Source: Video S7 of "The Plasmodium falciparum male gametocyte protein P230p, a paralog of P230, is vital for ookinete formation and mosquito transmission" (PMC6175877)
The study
The authors disrupt the gene for P230p, a 6-cysteine family protein and paralog of P230, in the human malaria parasite P. falciparum, and study gametocytes, male gametes and mosquito stages. For comparison they also use the rodent parasite P. berghei, including a double mutant lacking both P230 and P230p.

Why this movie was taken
Videos S7-12 are cited for the P. berghei part, which examines how activated male gametocytes behave among red blood cells. The caption gives only the number, so it is unsure whether this clip shows the double mutant or a control. Gametocyte-containing mouse tail blood is diluted in activation medium and viewed live, usually 12-20 min after activation, in a Bürker cell counter. It is a single light-microscopy panel; no fluorescent marker is being imaged. Most of the field is red blood cells. No clock or scale bar is visible; frame interval and magnification are not stated.

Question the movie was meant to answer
What do activated male gametocytes do in this preparation, and do they interact with the surrounding red blood cells?

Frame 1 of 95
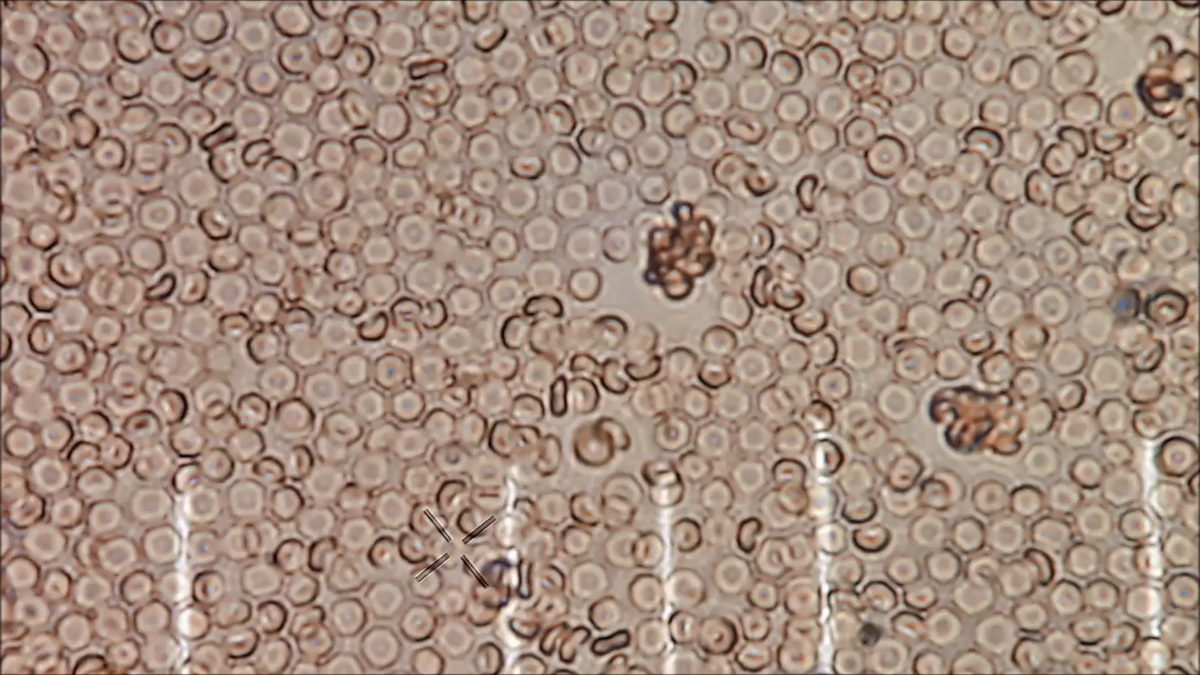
Mouse red blood cells, most of them probably uninfected, have settled into a near-continuous layer; no gametocyte can be told from them by shape here. From other work, a drop in temperature and a rise in pH with xanthurenic acid activate the male gametocyte. It replicates its genome three times, assembles eight axonemes and releases up to eight motile gametes, usually within 12-15 min (PMC10719364). The beating gametes also stick to red cells; a male with more than four tightly associated red cells counts as an "exflagellation centre" (PMC2851734). P230 and P230p are 6-cysteine gamete proteins. Losing P230 impairs red cell binding in P. falciparum, but P. berghei males lacking it formed centres as often as wild type (72-90% against 76-92%, PMC2851734), so a clump here cannot reveal the clip's uncertain genotype.

Most red cells lie singly or loosely overlapped. In at least three places, however, red cells are packed into tight, dark clumps, their stacked haemoglobin absorbing more light. Cell-poor space borders the central clump, as if its members were drawn from the surrounding layer. These are probably exflagellation centres already formed, each around a male. Simple agglutination could look similar, and one still frame shows no flagella; active tugging of the clumped cells would distinguish them.

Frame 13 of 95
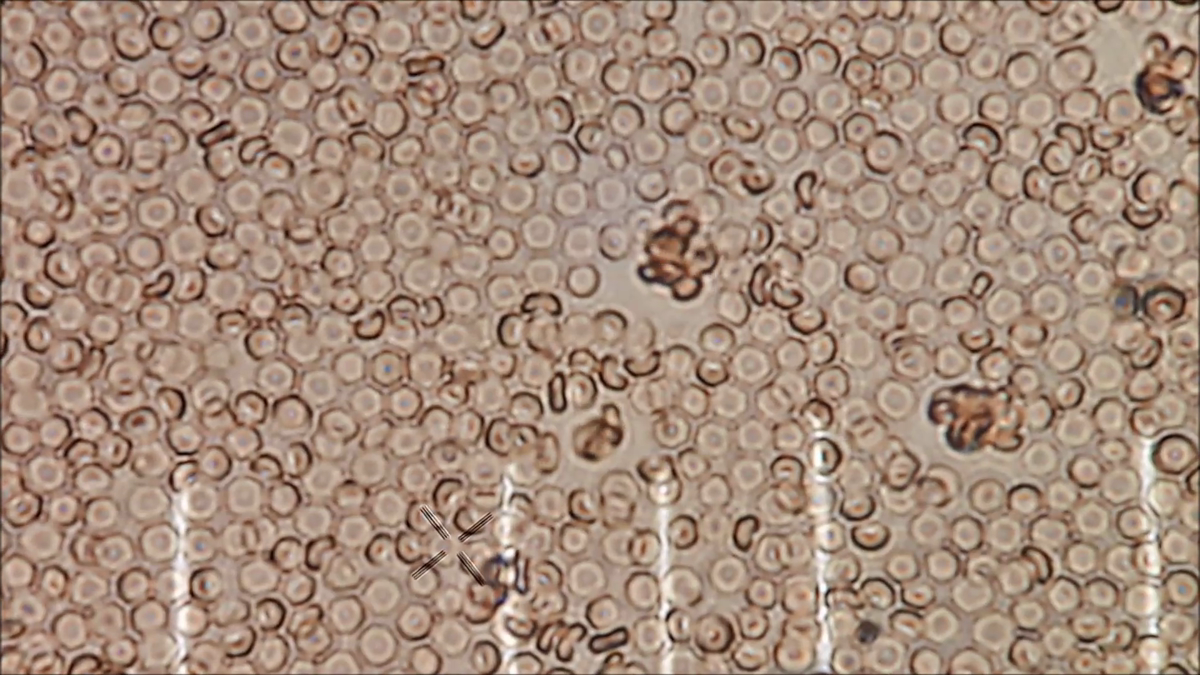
The clumped red cells are being worked from within, which favours exflagellation centres over passive agglutination. Red cells in the central clump shift and turn against one another, changing its outline from a compact rosette to a looser, lobed cluster, yet they stay together. The surrounding red cells hardly move, so flow or drift of the whole sample cannot explain this. Probably male gametes with beating axonemes are attached to several red cells at once, and each stroke pulls on this deformable load; the flagella themselves are not resolved.

Just below, a much smaller group does the same, more gently: a round cell and its crescent-shaped partner turn and overlap differently while their neighbours stay put. With about two red cells it falls short of a centre as usually counted (more than four, PMC2851734). It may instead be one or a few gametes attached to a pair of cells; free P. berghei gametes are known to seize and deform red cells in this way (PMC2851734). The clump to its right rearranges more subtly. No clump clearly gains or loses cells, so existing attachments are holding under the pulling; the genotype remains unknown.

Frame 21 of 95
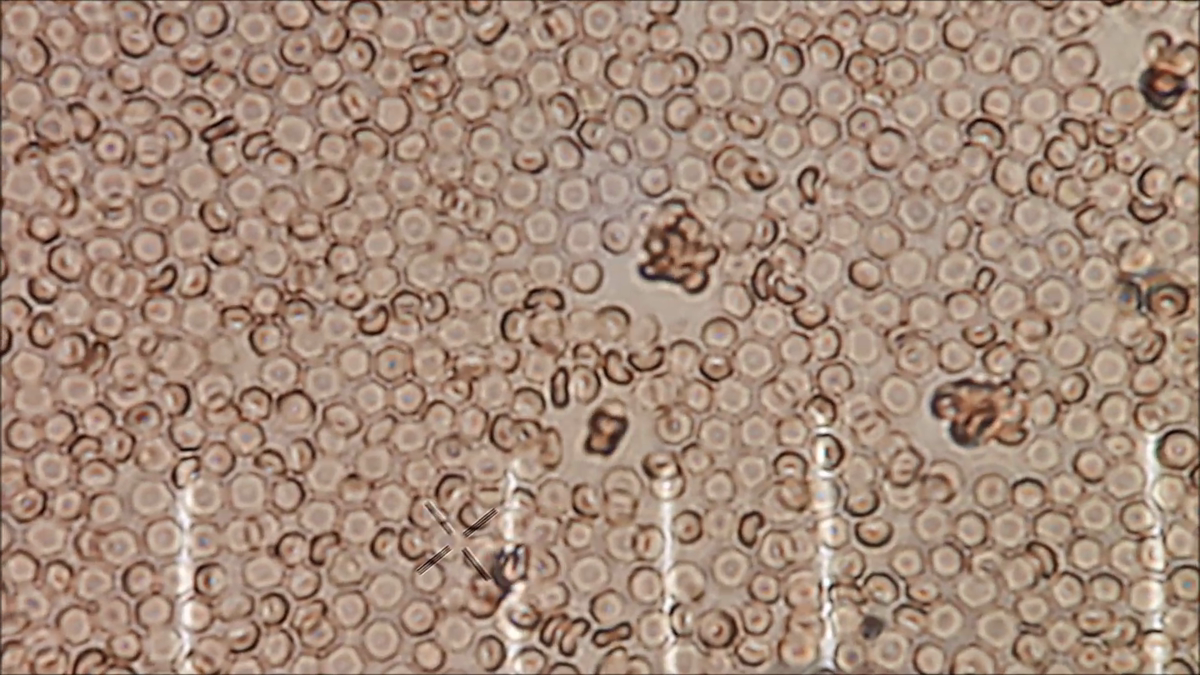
The small group below the central clump is being turned over, and faster than before, which strengthens the case that a motile gamete is attached to it. Its crescent-shaped partner cell first swings up into a narrow, upright rod beside the round cell. The round cell then rolls and folds into a compact, darker hourglass, while the partner stays attached as a pale cap above it, probably tipped out of focus. The darkening fits a disc rotated edge-on, which lengthens the light path through haemoglobin, so it need not mean that cells were recruited. Most adjacent red cells keep their arrangement, so the torque is local.

The central clump also changes, the gap between its upper and right-hand lobes closing without evident loss of members. The larger clump to its right only reshapes slightly. A new, more outward movement begins at the chamber's grid line below the small group: beside a dark mass of cells there, two flat red cells start to slide, one by about a quarter of a cell diameter. Another gamete or centre, partly hidden by the line, is possible. None of this settles the genotype.

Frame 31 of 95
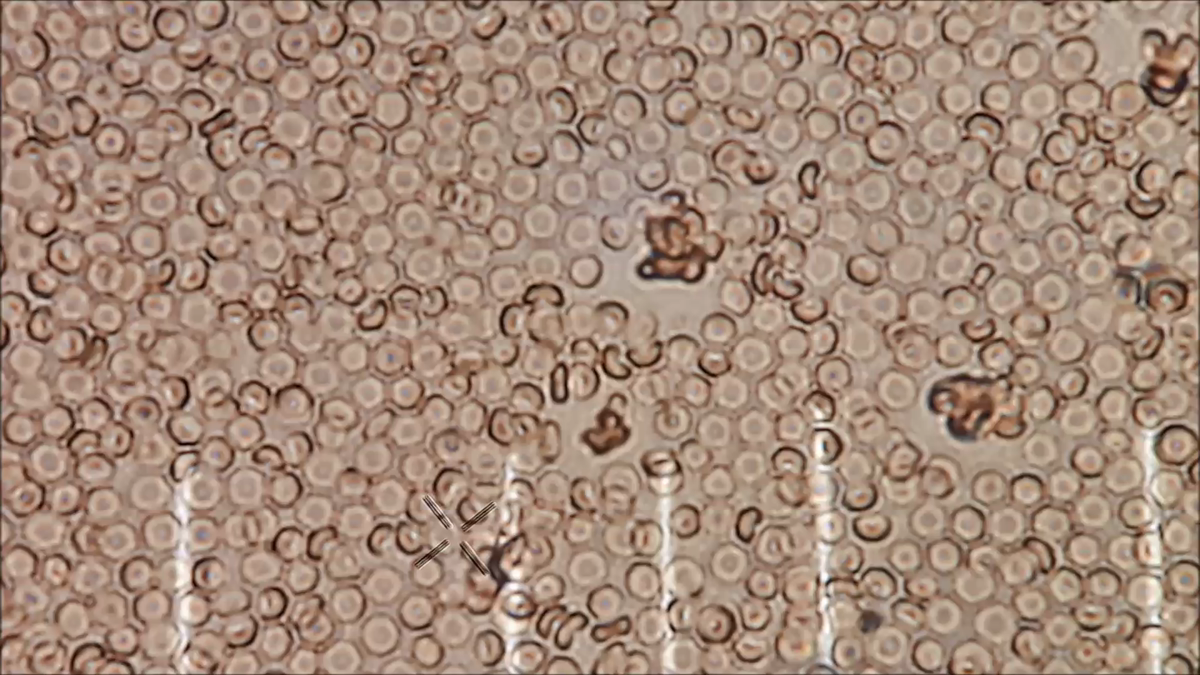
The small group below the central clump keeps being turned, so the force acting on it is sustained, as expected from a beating gamete rather than a clump settling. Its upright hourglass slants, crumples briefly and re-forms with the main mass lying crosswise. The pale cap above narrows into a beaded lobe. Because this partner can be followed without a break from the crescent beside the round cell, it is most likely a red cell seen at changing tilt rather than the male's own body.

In the central clump, the dark row of red cells along the lower border levels out while another lobe projects at the opposite side. The clump at the upper edge of the field shifts slightly, more than the free cells do, so it may be another active centre. The larger clump to the right changes little.

At the grid line below, the sliding flat red cell has now moved about half a cell diameter toward and along the line, and a flat cell above it moves about a third. The rest of the layer stays in place. The gathered cells of the main clumps are held and moved without visible increase, but here free cells are being displaced, whether drawn in or pushed aside.

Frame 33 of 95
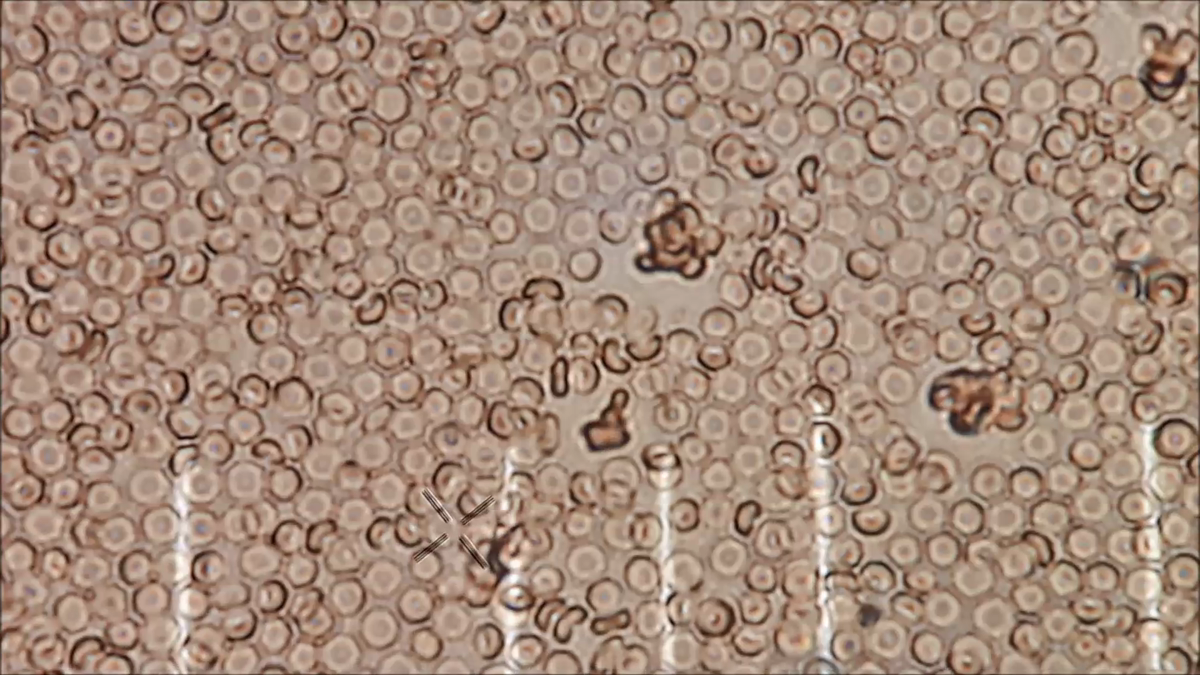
The small group below the central clump is still being levered, and its parts move separately rather than as one rigid body. Over two frame steps its projecting lobe changes from a pale bead on a narrow neck to a dark, continuous club standing clear of the mass, while the base flattens into a broad, squared block. The lobe is probably the partner red cell turned edge-on and back into focus while still attached to the base; stretching under tension is also possible.

In the central clump, the straight row of red cells along the lower border keeps its place while rounded lobes at its two ends become more distinct. The larger clump to the right remains the quietest: the dark lobe along its lower edge, already standing out before this step, only consolidates a little, so its activity is still the least certain. Neighbouring red cells keep their arrangement over this brief step, and no clump visibly gains or loses a member, so the attachments continue to withstand the pulling.

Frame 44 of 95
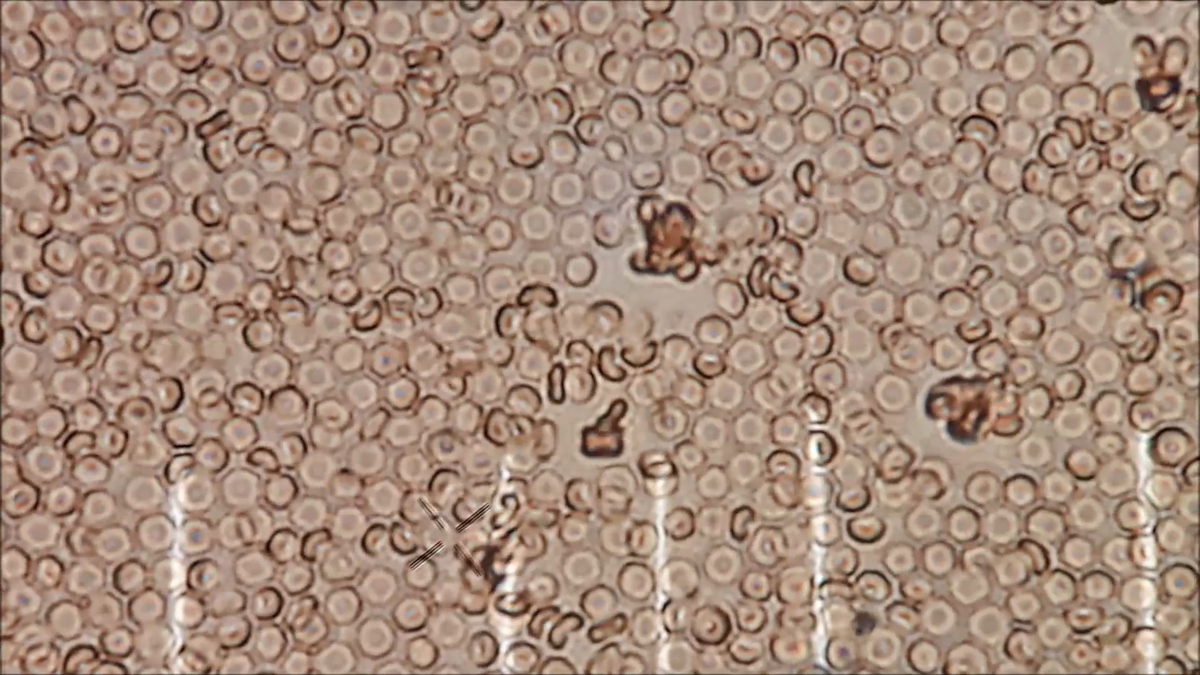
The small group below the central clump goes through one quick twist and then nearly holds its pose, so the load on it is uneven rather than a steady rotation. Its square base first crumples into an irregular, lobed mass, then re-forms as a block with the lobe attached. After that the lobe only tilts a little. Probably the gamete's strokes have become weaker or are opposed by the stiffness of the attached cells; loss of motility is possible, but this pause is too short to show it. The lobe now matches a free edge-on red cell nearby in length and width, which again favours a held red cell over the male's body.

The central clump keeps working: its lower lobes regroup and the mass ends taller and narrower. The clump at the upper edge parts its two arms more widely as its dark base folds. The right-hand clump reshapes only slightly. Around these clumps the neighbouring red cells keep their arrangement.

At the grid line below, however, the sliding flat cell has now moved about three-quarters of a cell diameter, leaving a cell-free gap beside the dark mass. This is the only place where free red cells are clearly displaced; the cause is not resolved.

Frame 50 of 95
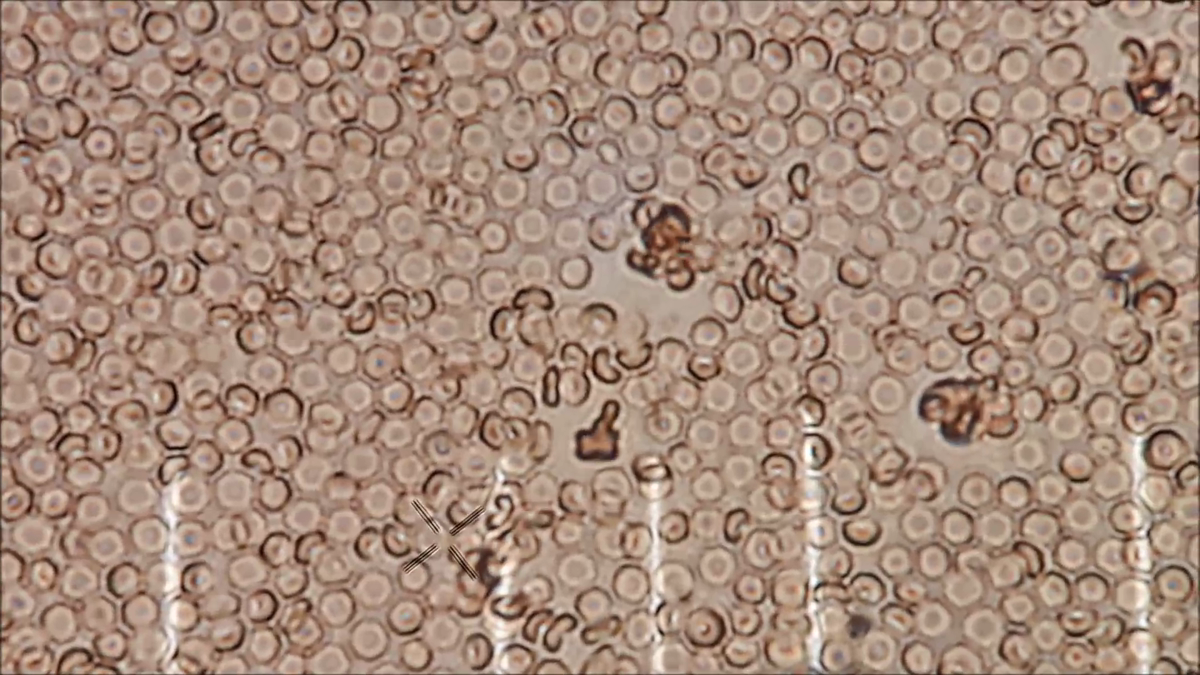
The small group below the central clump resumes its movement, so the near-pause noted earlier was not loss of motility. Its squared base skews, narrows into a wedge that runs into a shortened lobe, then squares off again with the lobe standing out. Returning to nearly the same pose suggests that the red cells are held at fixed contacts and rocked about them. Probably a beating gamete supplies the push and the elastic red cell membranes help restore the shape, though rotation in depth could also produce the wedge.

In the central clump, the lower red cells swing out into the clear space as separate rounded lobes but stay joined to the dark core. The upper-edge clump bends its arms differently, while the right-hand clump reshapes modestly. Neighbouring cells keep their arrangement over this interval, including the displaced ones at the grid line, whose slide has paused. No clump clearly sheds or recruits a cell, so attachment persists through renewed pulling.

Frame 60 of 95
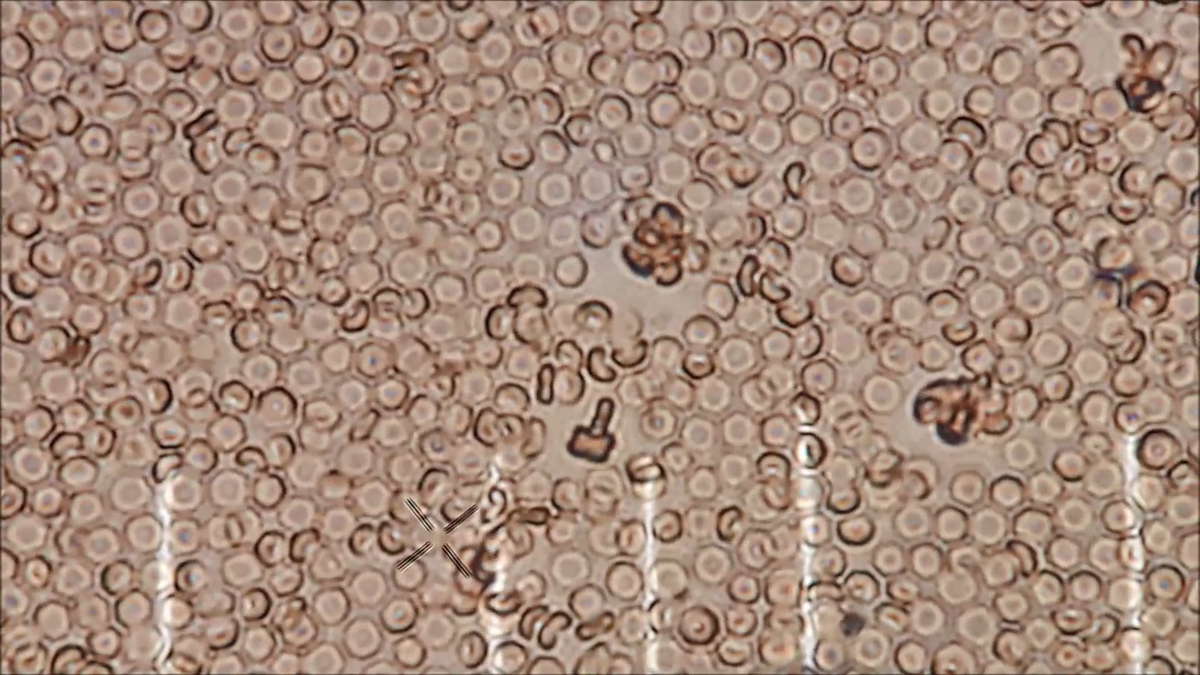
The small group below the central clump still rocks, but over a narrower range: its base stays a block throughout while the attached lobe tilts, shortens and lengthens again, ending as a slim, straight rod nearer the middle of the base. A stiff base with a hinged lobe suggests that the red cells are held at a few lasting contacts, and that a beating gamete moves one cell against the others. The lobe's changing length probably reflects tipping in depth more than stretching, because its end keeps a similar width.

In the central clump, the dense upper core loosens into a rosette in which several rounded red cells can be told apart, while an oval cell beside the core pales, probably tipping out of focus. All seem to remain joined, turned about their attachments rather than released. The upper-edge clump again shifts its two arms, while the right-hand clump changes only slightly. Most of the surrounding layer keeps its arrangement, but at the grid line a flat red cell above the new gap swings edge-on and darkens. The main clumps hold their cells without visible recruitment.

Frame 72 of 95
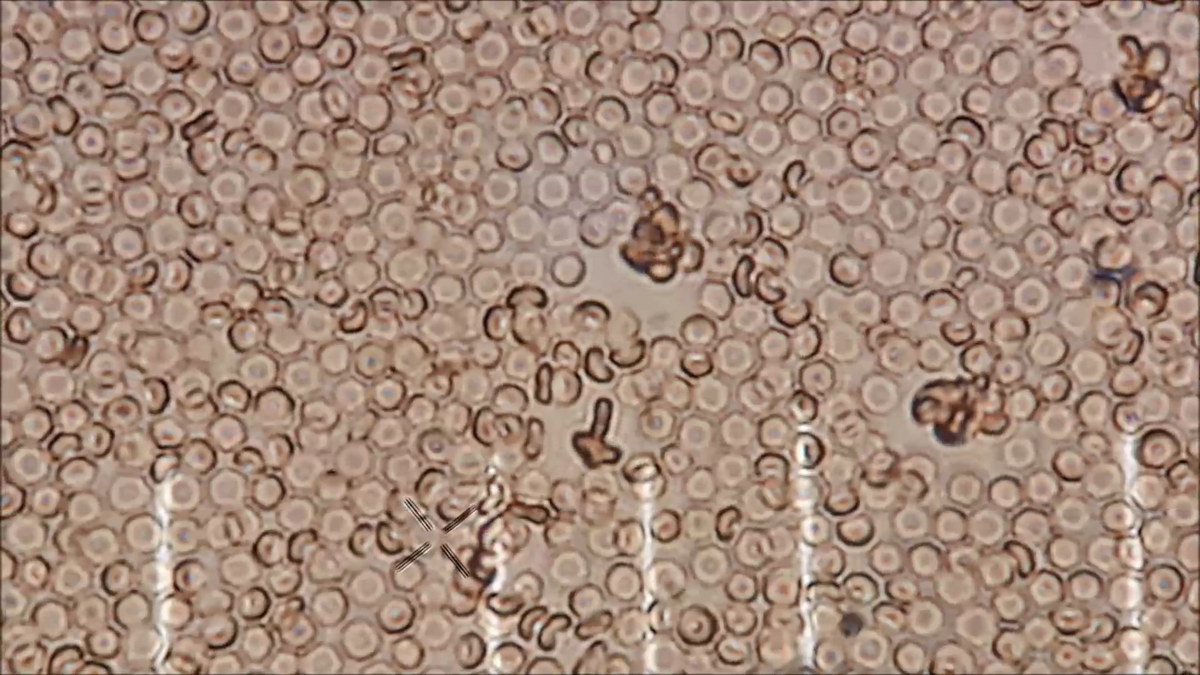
The small group below the central clump now bends mainly in its base, the reverse of the last interval, so the stiff base with a hinged lobe that I described was only a temporary pose. The squared base skews, briefly looks rounder and paler, then darkens and draws into a slanted wedge pointing away from the rod. The rod keeps nearly the same length and width and tilts only slightly. The base is therefore probably one folded red cell or more, perhaps with the male, that a beating gamete can bend or turn, while the rod is most likely a single red cell held edge-on. Tipping in depth could explain part of the paling and narrowing.

In the central clump, the cell that had paled at the top returns as a small rounded lobe while the rosette beneath it regroups. The upper-edge clump shifts its arms again, and the right-hand clump reshapes slightly. Cells around these clumps stay in place, except that one between the small group and the grid line tips edge-on. At the line, the sliding flat cell has now moved about one cell diameter and the gap behind it is wider. The main clumps still hold under continued, local pulling.

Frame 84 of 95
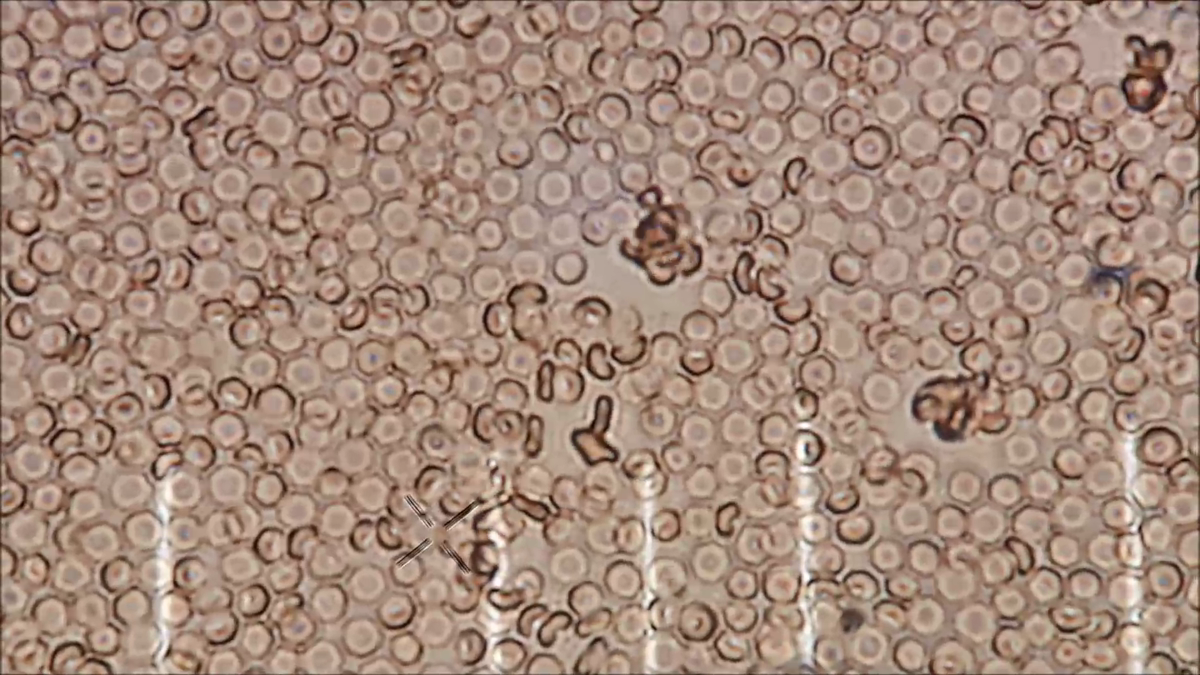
The small group below the central clump is still being rocked, but more quietly: it changes from frame to frame only about half as much as in the last interval, while the central clump works on undiminished. The wedge squares up, narrows along the line of the rod, then broadens and slants again, ending as an angular block with a paler interior. Throughout, the rod tilts only slightly. This fits red cells pulled back and forth about lasting contacts, probably by a gamete whose stroke is weakening or is limited by its load; the paling suggests that the base tips toward its flat face.

In the central clump, the lower red cells keep shifting around the dark core and end as a more open rosette. The lobe at the top becomes a distinct small ring, narrower than a free red cell; since it follows from the cell that projected there before, it is probably a folded or tilted red cell. The upper-edge clump tightens its base beneath its two arms, while the right-hand clump barely changes. Their neighbours stay in place; at the grid line the gap continues to widen slightly. I see no clear release from any clump.

